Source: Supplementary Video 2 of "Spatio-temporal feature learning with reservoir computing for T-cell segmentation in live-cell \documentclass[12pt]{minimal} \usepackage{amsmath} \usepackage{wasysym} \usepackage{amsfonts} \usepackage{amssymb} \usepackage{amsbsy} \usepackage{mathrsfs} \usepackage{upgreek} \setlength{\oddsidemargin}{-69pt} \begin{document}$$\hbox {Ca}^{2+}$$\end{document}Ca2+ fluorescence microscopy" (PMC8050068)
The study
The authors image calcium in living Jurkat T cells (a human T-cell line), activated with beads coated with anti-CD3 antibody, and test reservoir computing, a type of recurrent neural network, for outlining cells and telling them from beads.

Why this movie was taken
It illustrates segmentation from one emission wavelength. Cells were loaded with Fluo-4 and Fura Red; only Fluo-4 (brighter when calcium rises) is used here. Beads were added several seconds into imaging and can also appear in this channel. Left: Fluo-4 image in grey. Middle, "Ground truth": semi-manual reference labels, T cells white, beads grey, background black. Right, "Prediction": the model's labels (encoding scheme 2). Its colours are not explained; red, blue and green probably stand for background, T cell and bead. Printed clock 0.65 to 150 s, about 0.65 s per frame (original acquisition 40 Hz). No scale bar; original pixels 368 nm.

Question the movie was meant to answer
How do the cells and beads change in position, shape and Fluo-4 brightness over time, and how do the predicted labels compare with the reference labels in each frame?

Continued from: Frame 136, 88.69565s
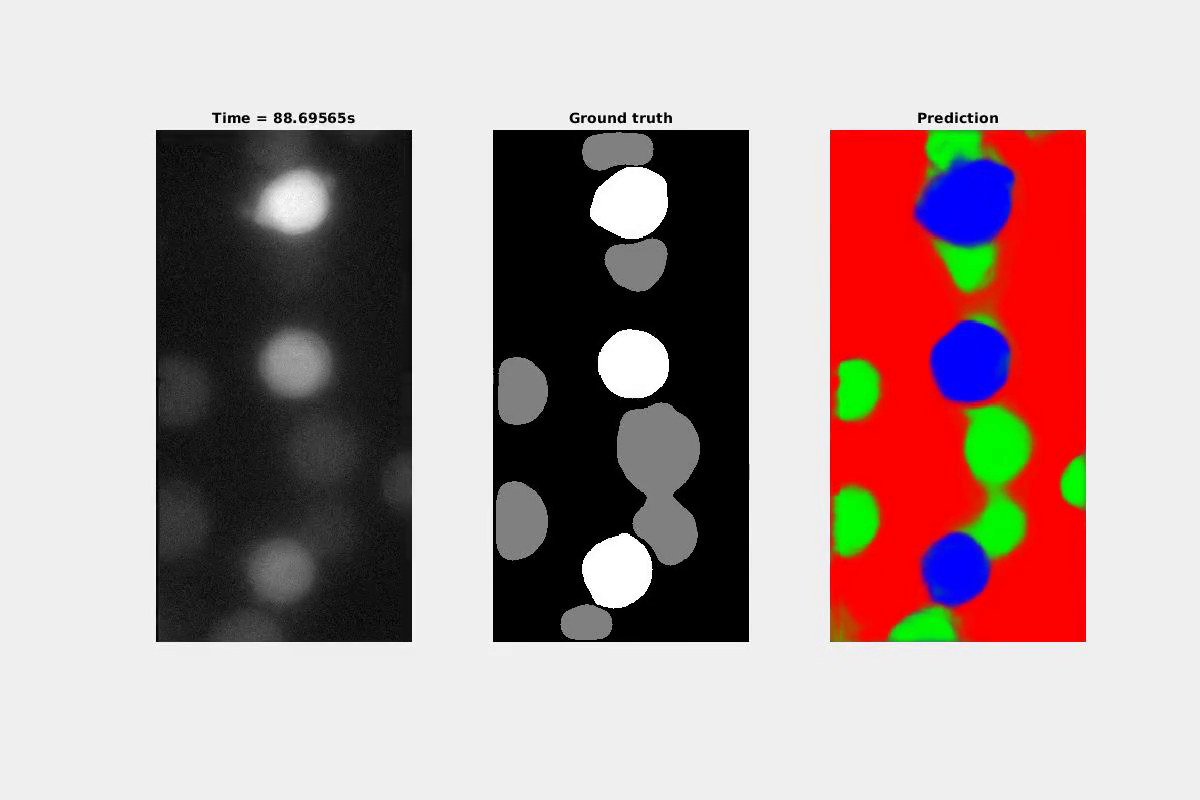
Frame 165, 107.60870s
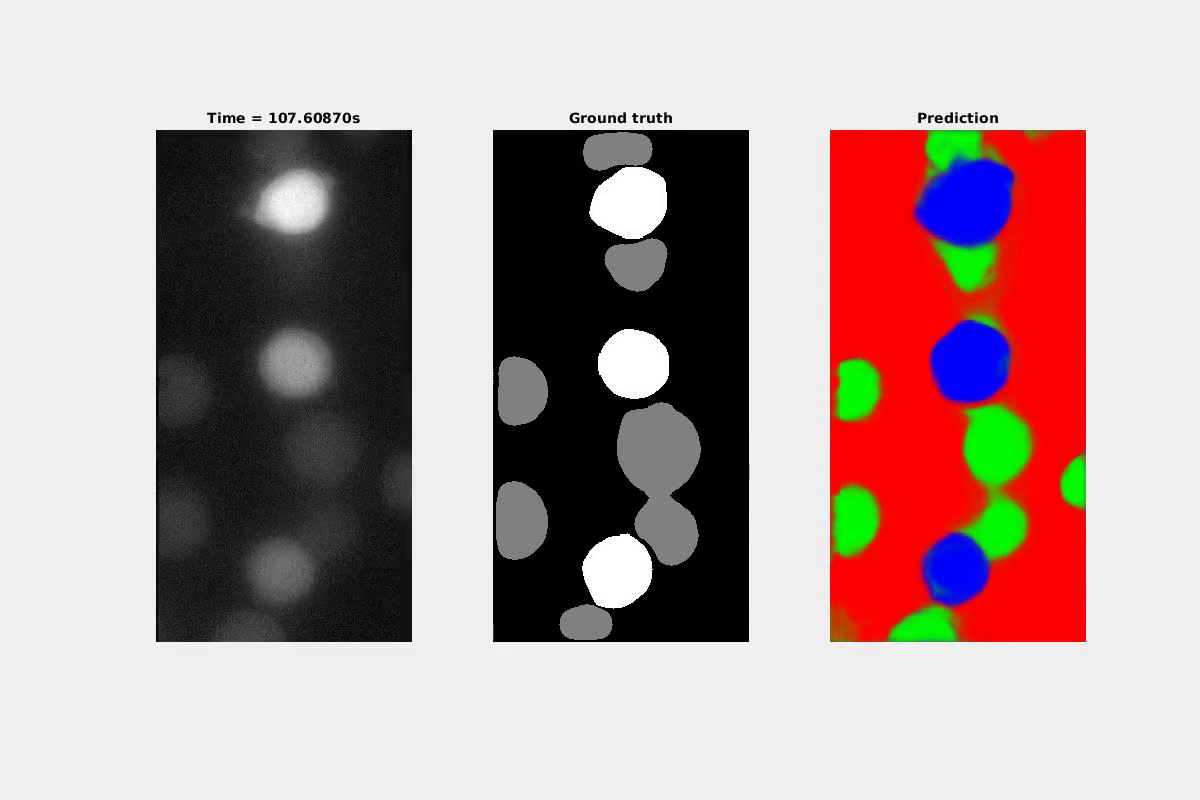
The middle T cell holds its calcium-like plateau, reaching its highest Fluo-4 level near 108 s, close to twice the level before the rise. This is about 100 seconds after bead light first appeared. Soluble anti-CD3 gave a Jurkat calcium peak near 120 s in other work (PMC2653282), and anti-CD3 surfaces usually give a sustained elevation (PMC3893272), so both timing and persistence are compatible with bead-driven receptor signalling, although contact is not shown and slow baseline drift remains possible. The lower cell still falls, by about 7%, while the beads have stopped fading, so its loss is now plainly its own. No cell spreads or wraps around a bead, and the upper cell's protrusion does not extend.

The beads are almost still, and the one below the middle cell has become a fairly crisp disc. The reference changes only by tiny adjustments. The model keeps all three identities, but faint bead label persists at the margins of the middle and lower cells, probably because their blurred edges resemble bead light.

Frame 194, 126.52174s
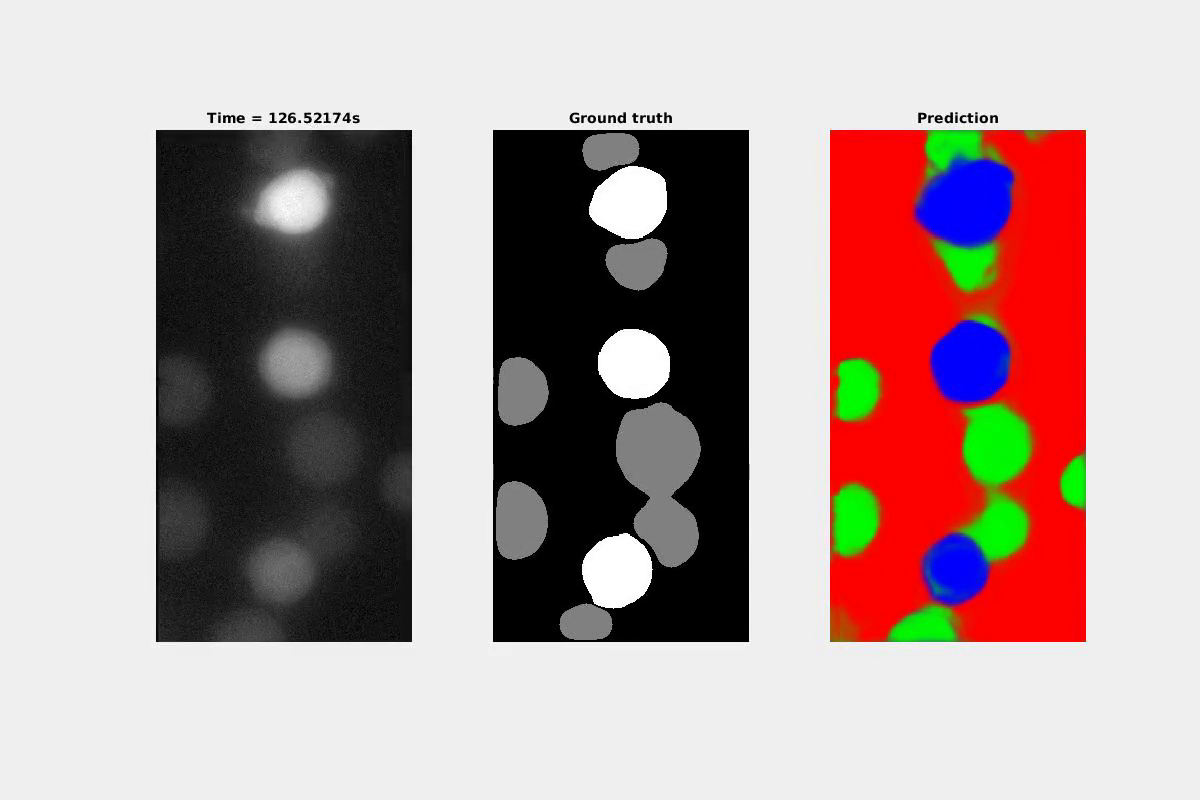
The three T cells show no new calcium response. The middle cell's Fluo-4 signal stays close to its plateau, having lost only about 1%, so a raised level has now lasted well over a minute. In T cells generally, this persistence fits continued ORAI entry after store release. The lower cell's fall is flattening, at about 5% over these 19 seconds, as expected if calcium is nearing rest, though dye loss could also slow. The upper cell stays brightest and keeps its protrusion. Well-engaged receptors would also tend to drive actin-based spreading onto a bead within minutes, but all three cells keep their outlines. The middle cell's signal is therefore compatible with receptor engagement, while its shape gives no support for it.

The beads stay in place. The reference shortens the bead beyond the upper cell, while the Fluo-4 haze there does not visibly change, so this is probably redrawing rather than bead movement. The model still identifies all three cells, but faint bead label persists around the lower cell's inner margin, probably because this dim cell remains the closest to the beads in brightness.

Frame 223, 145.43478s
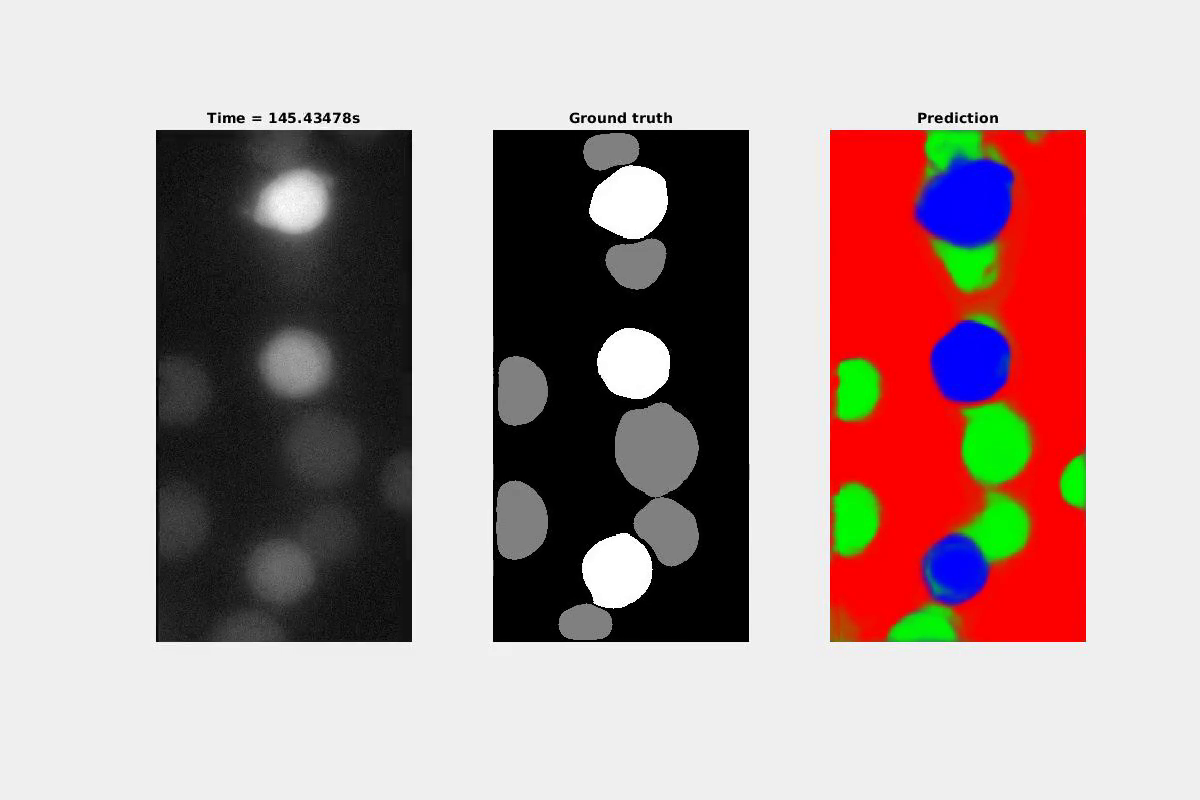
The three T cells end this stretch without a new calcium response. The middle cell's Fluo-4 slips by about 2% but stays far above its starting level, the upper cell stays brightest, and the lower cell's fall has almost levelled off. None spreads, moves or changes its outline. The middle cell's sustained elevation remains the movie's main candidate for a bead-driven response; without a ratio or visible contact it cannot be separated from spontaneous calcium entry.

The beads also stay in place, and the ones below the middle cell and near the lower cell are now clear discs. The reference gradually narrows, then cuts, the neck joining these two. Their Fluo-4 discs do not move apart, so this is probably redrawing as they become clearer rather than two beads parting. The bead near the lower cell overlaps that cell's border in projection, yet the cell shows no rise. The model, essentially unchanged, already showed two rounded beads with only a weak link, so the reference has moved toward the prediction here.

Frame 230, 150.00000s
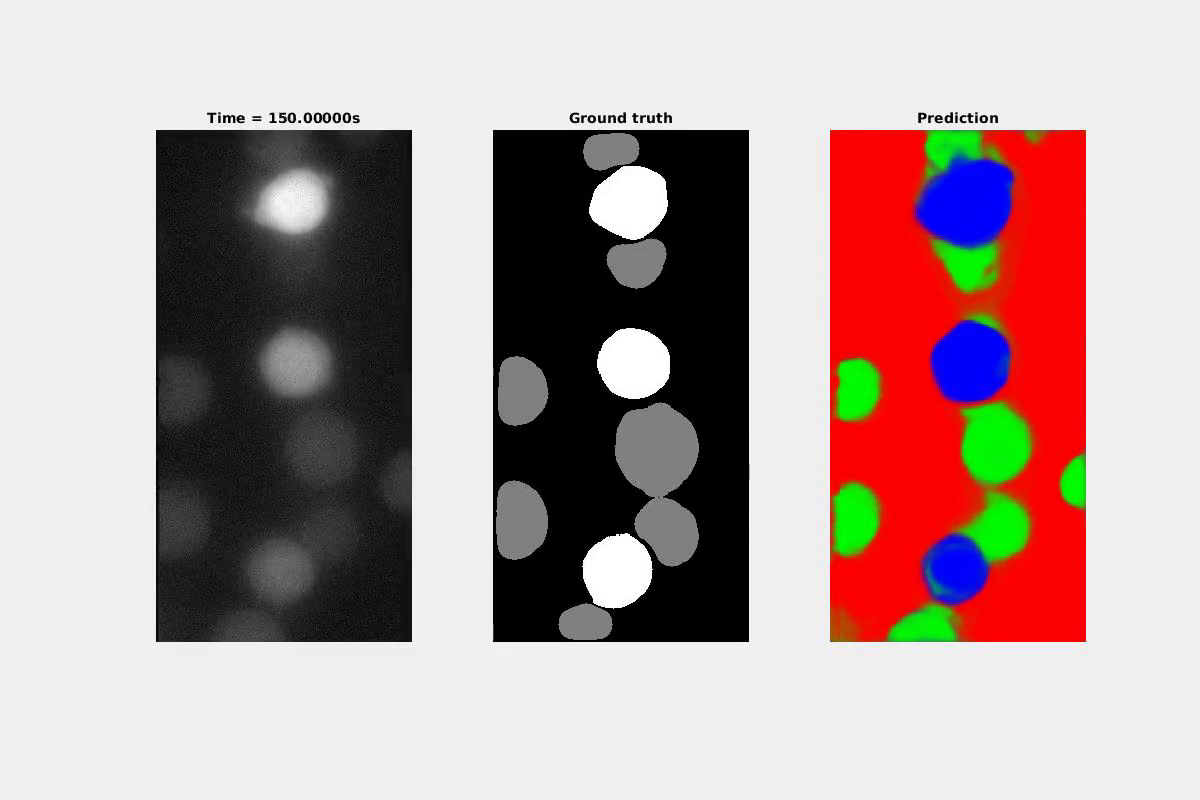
The three T cells end the movie without a new calcium response: over these last 4.6 s Fluo-4 holds nearly steady in each, and none moves, spreads or changes outline. The upper cell stays brightest with its protrusion, so its signal could reflect dye loading or calcium raised before filming. The middle cell keeps most of its near-doubling, the only candidate rise. The lower cell ends with little more than a third of its early signal, which clearance of raised calcium could explain, but so could dye loss. Receptor engagement by beads is possible for the middle cell but not shown; the unused Fura Red signal could help separate calcium from dye loading or loss.

The beads also stay still, while the reference shifts only at its margins. The model finishes with all three cells correctly identified, but draws the bright upper cell about half again too large in area and the middle cell about a quarter too large, probably by including their glow, and the dim lower cell about a seventh too small. It also keeps the edge bead that the reference omits, so not every mismatch is the model's error.

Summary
In T cells generally, anti-CD3 engages the receptor complex, and PLCγ1-made IP3 releases calcium from the ER. STIM then opens ORAI channels, sustaining the rise. Three Jurkat cells start at different Fluo-4 levels, bright in the upper and lower cells and dim in the middle one, so calcium state and dye loading are confounded. Bead light appears from about 6.5 s, and most beads are near full brightness by 18 s; another appears by 27 s, and one near the lower cell gathers from about 30 s. The lower cell fades smoothly from about 6 s, losing nearly two thirds of its signal above background by 150 s. The middle cell turns upward at about 39 s, reaches half its rise by 52 s, peaks near 108 s at about 1.9 times its earlier level, and slips only about 4% by the end.

Most beads brighten in place, with edges as sharp as the middle cell's, rather than sharpening as sinking would predict. The bead below the middle cell is the exception, tightening from a diffuse spot at 18 s to a disc by 150 s. No cell spreads or crawls, and activation by beads remains unproven.

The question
The movie answers partly. Cells barely move or change shape; beads appear around them, while the middle cell brightens and the lower cell dims (0.65, 69.8 and 150 s). The display seems scaled to the upper, brightest cell, so its apparent steadiness is not evidence of steady calcium, but the opposite changes of the other two are robust to scaling. The calcium cause stays open without the Fura Red ratio. The model starts with a shrunken middle cell and false bead rims (0.65 s), merges beads into a sheet (10.4 s), then gives cell label to the bead under the lower cell (18.3 s). By 69.8 s all identities are right and bead overlap with the reference is good. The upper cell stays over-drawn from about 6 s, by about half in area at 150 s; the middle cell goes from too small to about a quarter too large, and the lower cell ends slightly too small. Reference masks sometimes precede visible beads, and the edge bead dropped at 20.9 s remains in Fluo-4, so disagreement is not always model error.

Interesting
The middle and lower cells change in opposite directions under the same illumination. The lower cell's fall follows a single decay with a time constant near 40 s, and goes well beyond the roughly one-quarter dimming of established beads between 20 and 90 s. It may be clearing calcium raised before filming. I am confident of the brightness changes, but not of calcium; dye leakage could contribute. The Fluo-4/Fura Red ratio, uncoated beads, and ionomycin then EGTA calibration would test this.

The middle cell's rise begins about 32 s after bead light appears and is sustained, as expected of anti-CD3 responses in Jurkat cells (PMC3893272), but it ramps over some 35 s without a spike. It could mean receptor engagement with ORAI-dependent entry, or spontaneous drift. Confidence is moderate that it is a real change in the cell, low that beads caused it. Z-stacks could establish contact; an ORAI blocker or calcium-free medium could test entry, and an Lck inhibitor could test receptor signalling.

The upper cell's protrusion keeps its base, but its outer strand dims gradually through the movie, somewhat more than the beads do. It could be a thinning membrane extension, one leaving focus, or largely the dimming shared with the beads. Confidence is low. Membrane and F-actin labels in z-stacks would distinguish these.

